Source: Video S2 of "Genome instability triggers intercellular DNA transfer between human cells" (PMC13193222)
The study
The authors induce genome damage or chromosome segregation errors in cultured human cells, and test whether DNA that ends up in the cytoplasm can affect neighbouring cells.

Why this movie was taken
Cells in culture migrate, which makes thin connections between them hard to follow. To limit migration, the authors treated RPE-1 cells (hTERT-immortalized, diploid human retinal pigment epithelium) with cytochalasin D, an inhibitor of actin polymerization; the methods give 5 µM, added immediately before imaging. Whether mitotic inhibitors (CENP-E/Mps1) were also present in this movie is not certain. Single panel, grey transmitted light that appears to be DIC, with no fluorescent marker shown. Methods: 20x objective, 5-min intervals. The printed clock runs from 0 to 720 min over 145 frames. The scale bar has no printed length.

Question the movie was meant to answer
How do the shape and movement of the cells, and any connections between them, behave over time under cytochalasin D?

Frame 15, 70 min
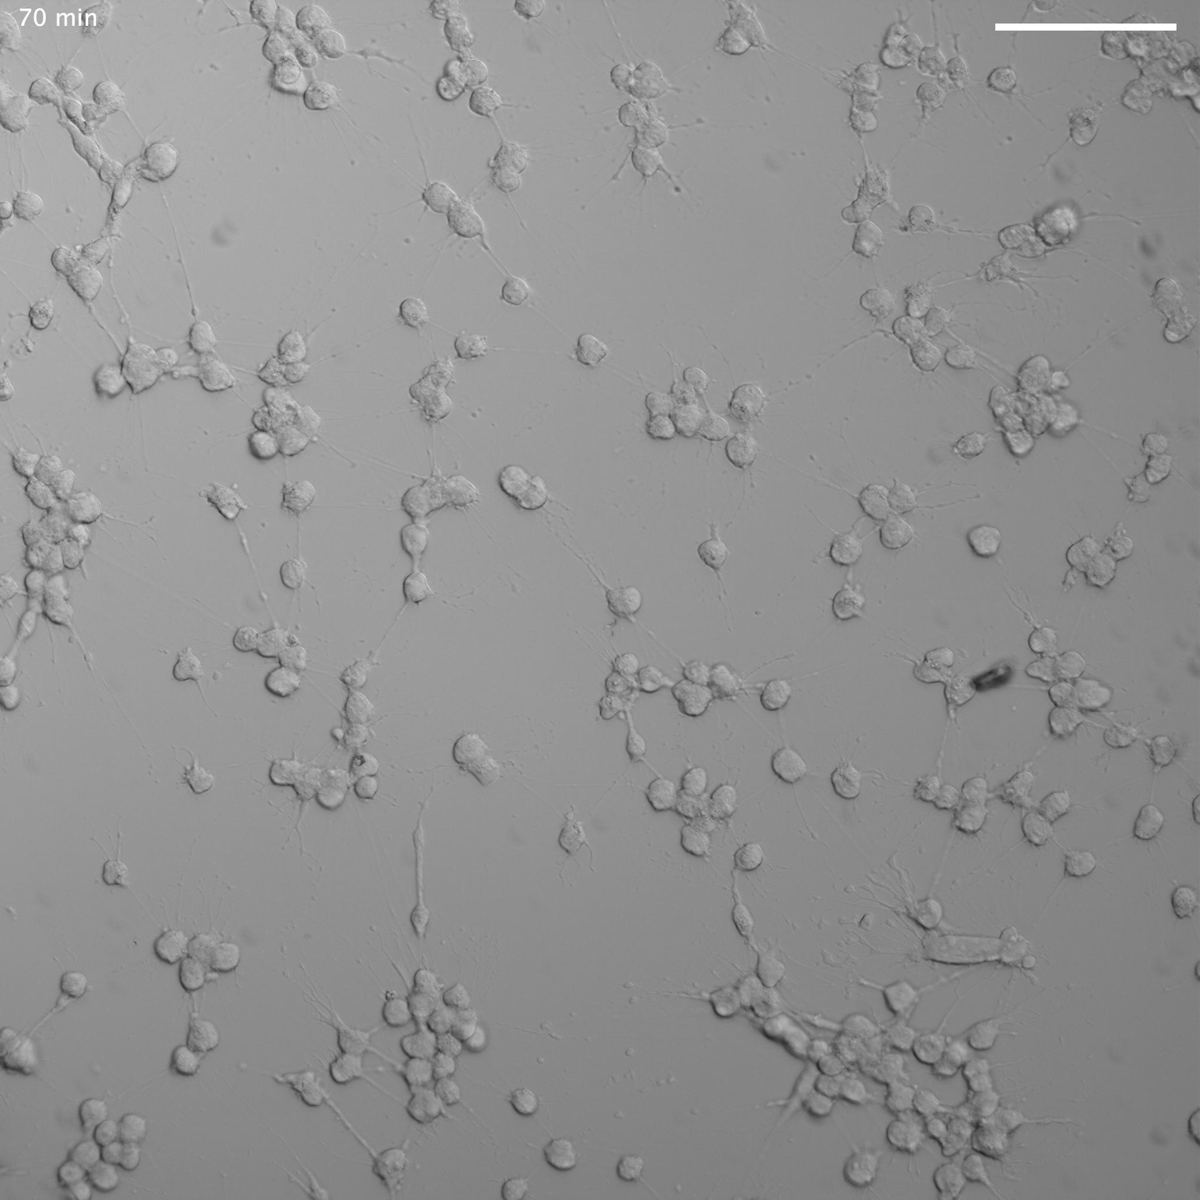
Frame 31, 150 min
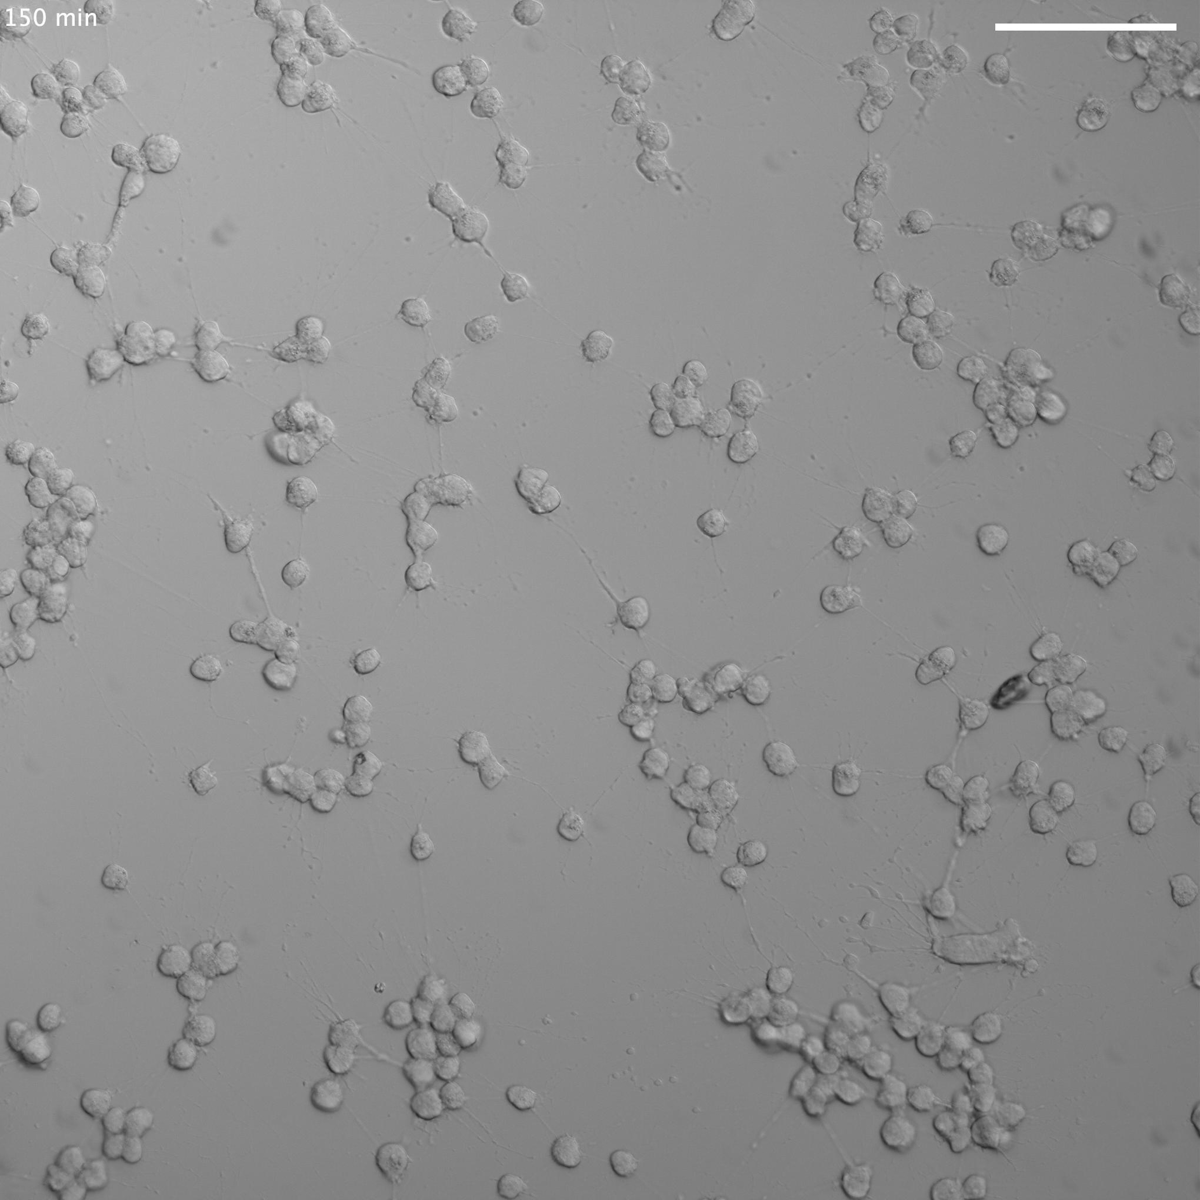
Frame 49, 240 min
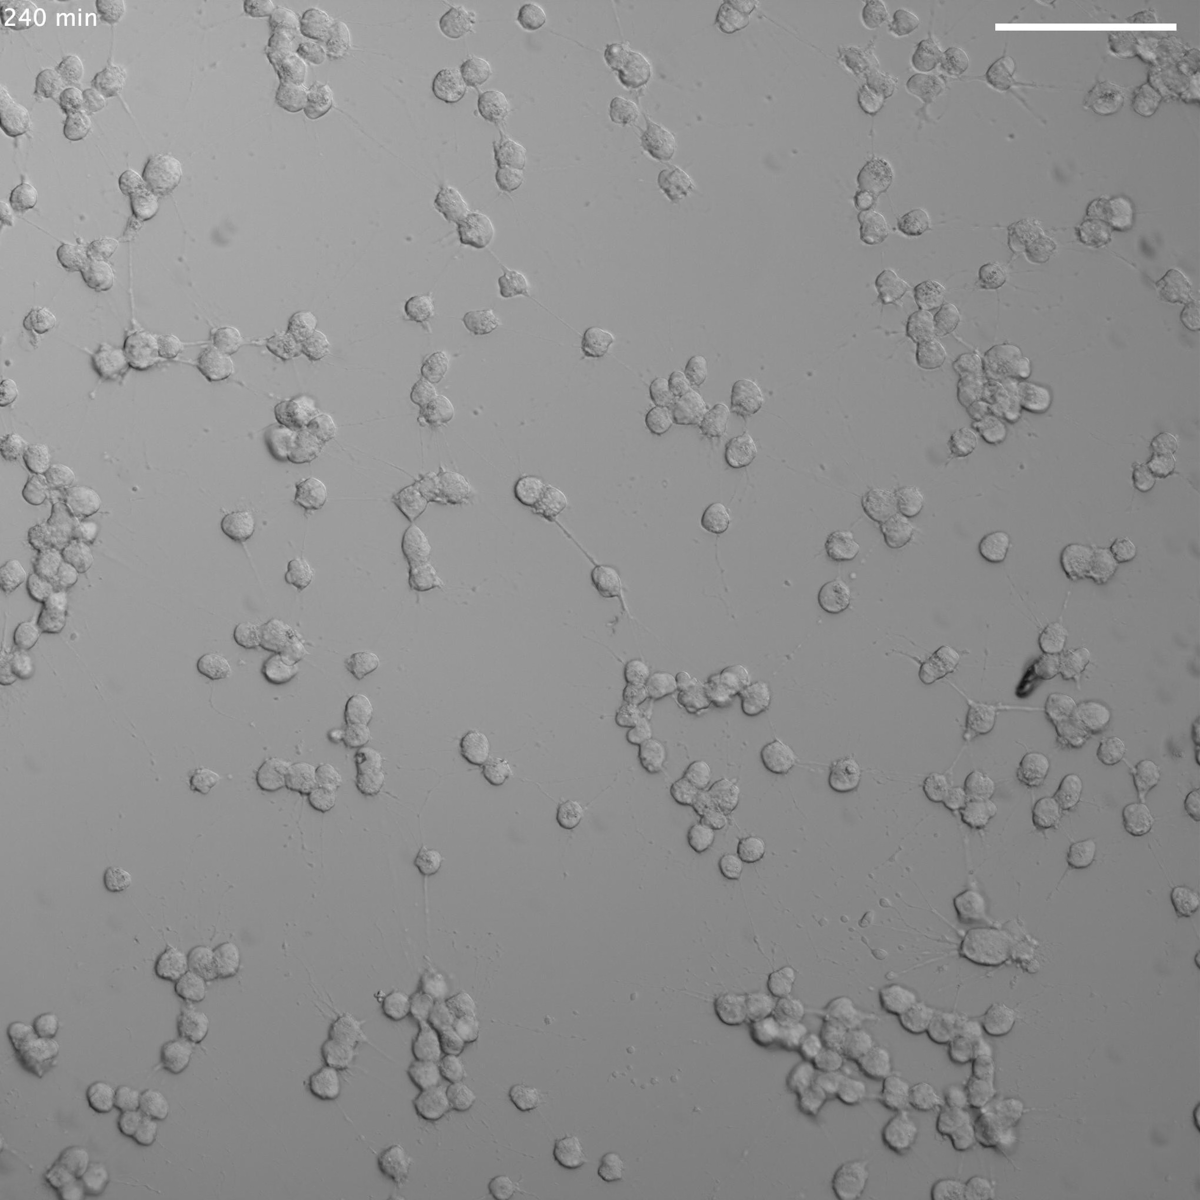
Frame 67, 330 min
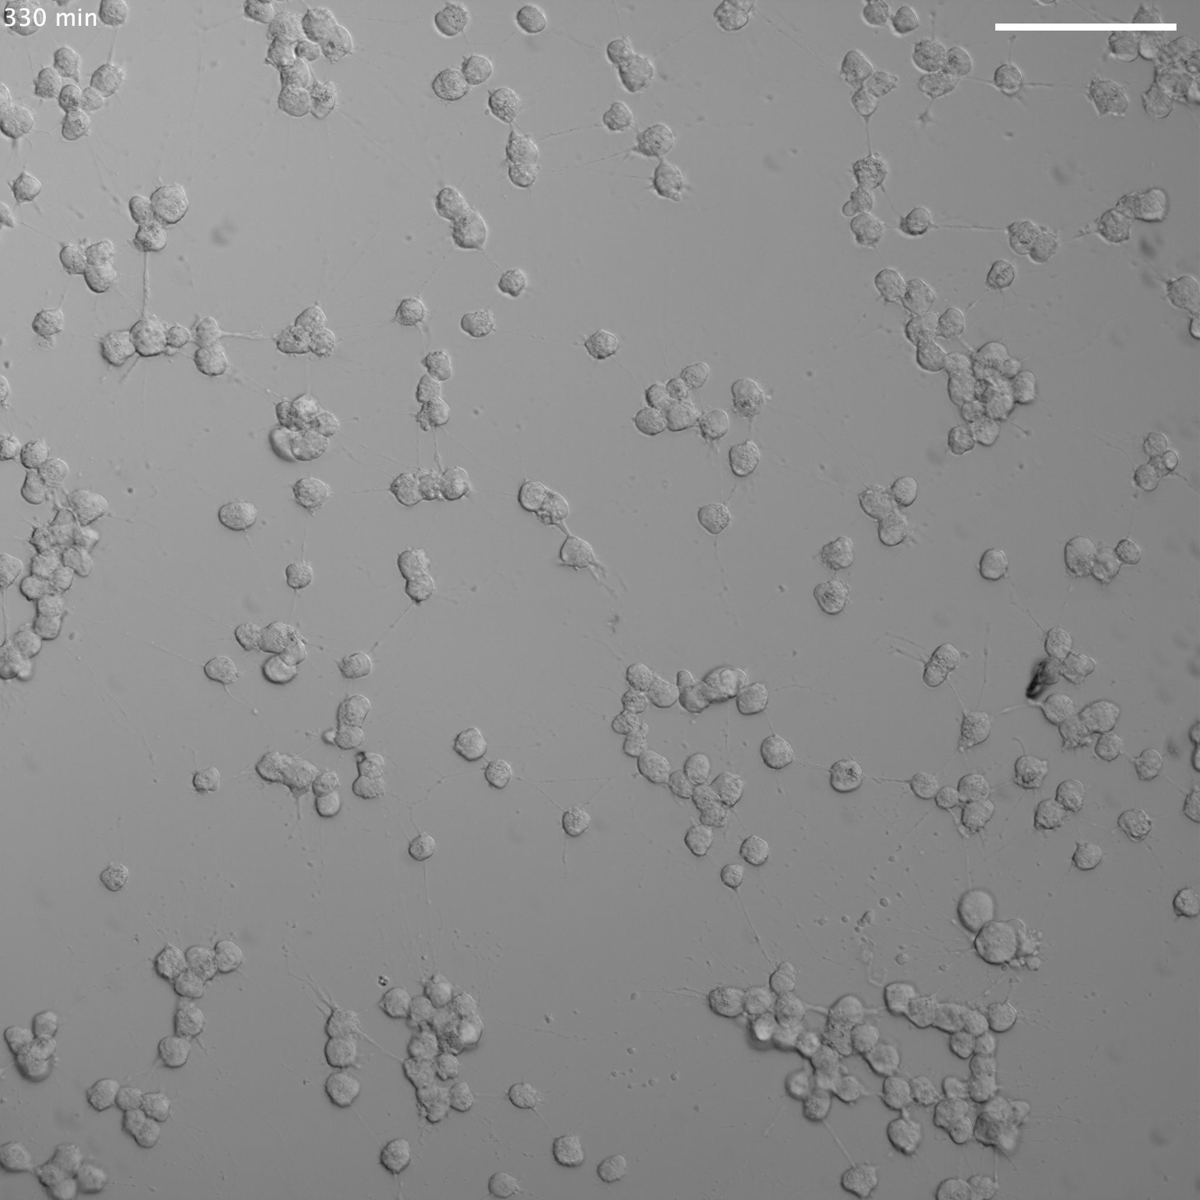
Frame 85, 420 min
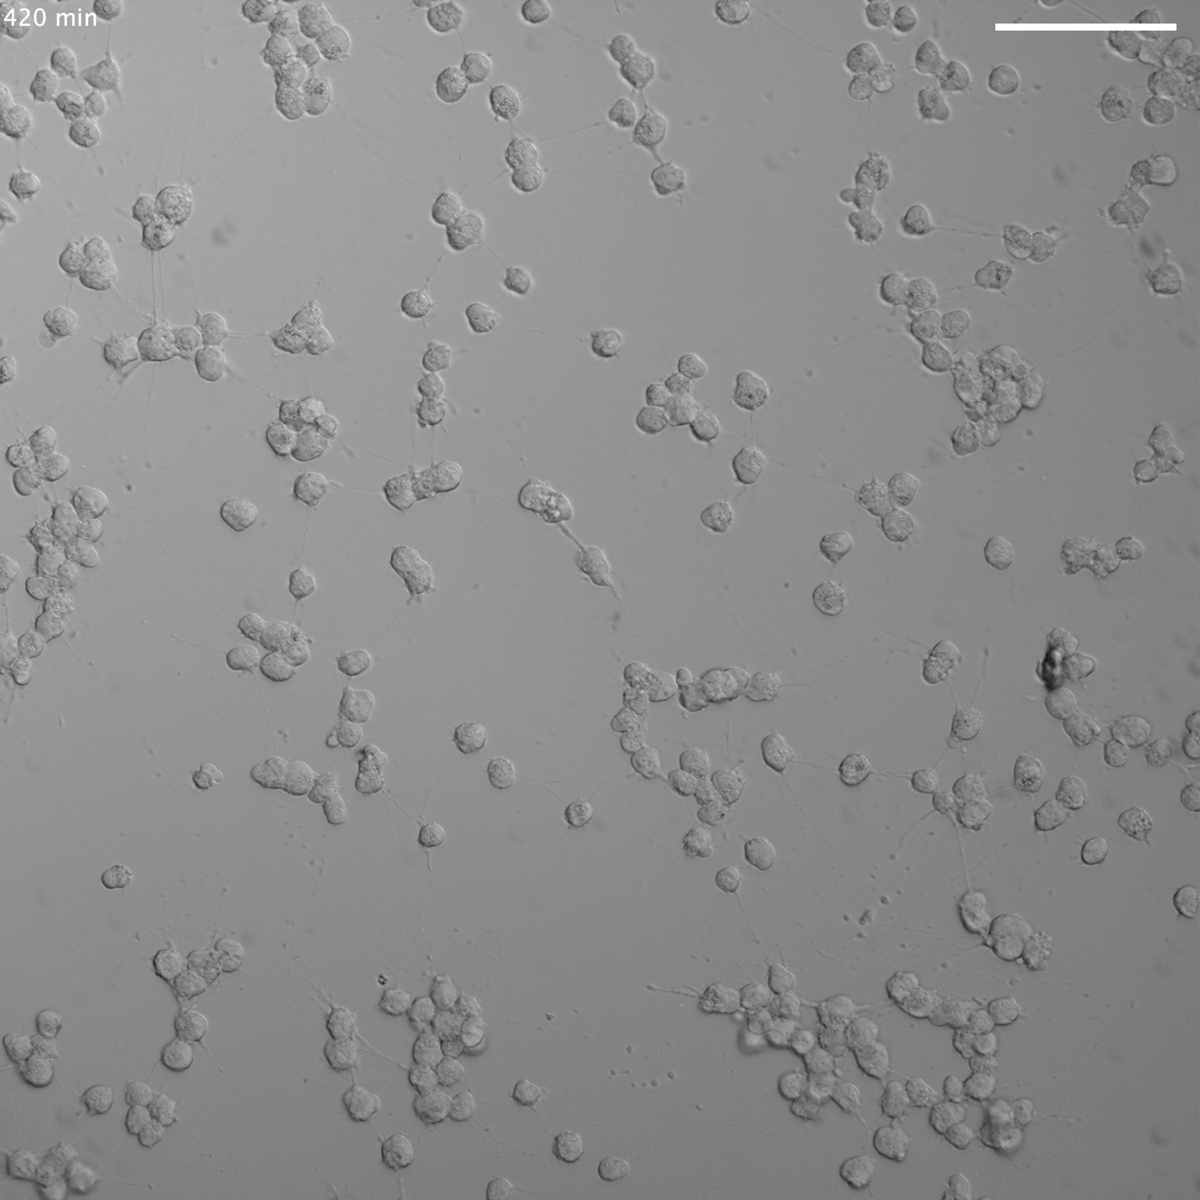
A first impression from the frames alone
A swelling on an intercellular link splits and its parts travel to opposite ends; later beads run up the same link. The frames show a swelling growing on this link from about 130 min. It divides at about 195-205 min, with one part joining each end. At about 305-330 min the neighbour's process breaks into beads that travel up to the cells above. Part of one cell's process therefore ends on other cells without visible crawling, which bears on whether cell contents can reach neighbours. Tension-driven beading and recoil of a broken process is the simplest explanation. Cytoplasmic delivery or uptake is only a guess, since DIC shows neither continuity nor DNA.

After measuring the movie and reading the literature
One swelling on a cell-to-cell thread splits
On one thin thread joining drug-rounded human cells, a swelling that slid down from the upper end met another rising from the lower cell, and the merged lump separated into a small part that went up and a larger part that went down; two hours later, beads from the lower cell's process ran up the same thread.

Whether cell contents were handed over cannot be settled here: the film has no label, and two-colour labelling or photobleaching of the link cannot be run on it. What can be said is what moved, and where.

When actin is blocked, these retinal cells round up but stay tied by thin threads. On one thread a swelling does split and its parts do go to opposite ends, and more beads climb later. Frame-by-frame views and a kymograph show both events, with negligible drift and no repeated frames. The split is clear on 1 of 16 threads examined and on none in the one independent film under the same drug, Video S4. Moving beads in general are common, on about 7 of the 15 other threads by eye.

The detail changes the reading. The first swelling forms at the upper end of a thick process that looks continuous with the lower cell, and slides down as that process shortens. It meets a second swelling rising from the lower cell, and at 195-205 min a small bead goes up while the larger part goes down. This suggests a retracting process that loses a bead to its tether. Two separately owned swellings that met and returned remain possible. The upper part has about half the signal of the knob that came down, against pure return, but travelling beads also lose 17-29% of their signal. On another thread, two beads meet and everything goes to one end, so meeting does not always bring division.

From 305 min the lower cell's neck breaks into beads that climb at about 0.8 um/min (scale inferred) onto a process of a small upper cell. They are not seen to enter it: knobs persist and some beads return. Tension and microtubule motors are both untested; the paper's Fig. S1B shows microtubules in such threads under this drug.

The source paper already says that these threads "continued to traffic bulky cargo", citing this film, and shows a one-way bead on another thread of the same field. The speeds here lie in its plotted range. Bulges moving between retinal pigment epithelial cells by DIC date from 2012, and a mitochondrion dividing with parts moving both ways in a nanotube from 2024. What is left as new is one clear example of a merged swelling dividing toward both cells, with partial return later: a small addition to known behaviour.

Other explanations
1. Rebound: two swellings, one owned by each cell, meet and each returns to its owner. For: X-shaped kymograph; beads meeting from both cells also on link I. Against: the upper part after the split has about half the signal of the knob that came down (691-766 versus 1374), a drop larger than the 17-29% lost by travelling beads, but the signal is not volume. Probability 0.2 for the first event; it does not explain the second.
2. Cargo delivered through an open nanotube into the recipient. For: DNA-positive bulge crossing under the same drug in Video S4. Against here: knobs persist outside the cell body for tens of minutes and some beads return; no label. Probability 0.15 for the first event's upper bead; 0.3 for part of the second.
3. Vesicle or debris sliding on the outside of the strand. For: many beads lie on nearby fibres. Against: the swellings arise from continuous processes. Probability 0.1.
4. Focus change, drift or overlapping strands. Against: drift at most 0.4 px per frame and separation over several frames. Several strands are visible by 450 min, so overlap is not fully excluded. Probability 0.05.

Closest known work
Nearest: PMC13193222 (source, opened): same cells, drug and field, one-way beads. PMC3310865 (opened, passages; ARPE-19 RPE, 2012): by DIC, bulges "moved along the tube from one cell to the other"; no split in the passages read, and those tubes lack microtubules and vanish in latrunculin B. PMC11035862 (opened, passages; H28 cells, 2024): a mitochondrion in a nanotube divides and its parts move both ways, with membrane bulging; faster (0.8-8.1 um/min) and labelled.
Supporting mechanics: PMC11900186 (opened, passages): tension- or volume-driven bulging of retraction fibres, not a link between cells.
Abstracts only: PMC7018976 (beaded nanotube model), PMC11011538 (bidirectional mitochondria in nanotubes).
Left as new: one example of a merged swelling of unknown content dividing toward both cells, followed by ascent of more material and partial return, with actin inhibited.

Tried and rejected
- Drift, repeats or splices in the window: rejected.
- Swelling born mid-link: rejected.
- Video S3 as an independent repeat: rejected, it is a crop.
- Split as a general behaviour: rejected; 1 of 16 links clear, 0 of 1 independent movie.
- Meeting of beads always leads to a split: rejected by link I.
- Signal balance as proof of exchange: not accepted; the drop to about half favours exchange over pure rebound, but travelling beads also lose 17-29%.
- Complete uptake by 330 min: not supported.
- Limits: links were chosen by eye and fixed lines fail when cells drift.
- Searches on cytochalasin beading and pearling gave no closer match.

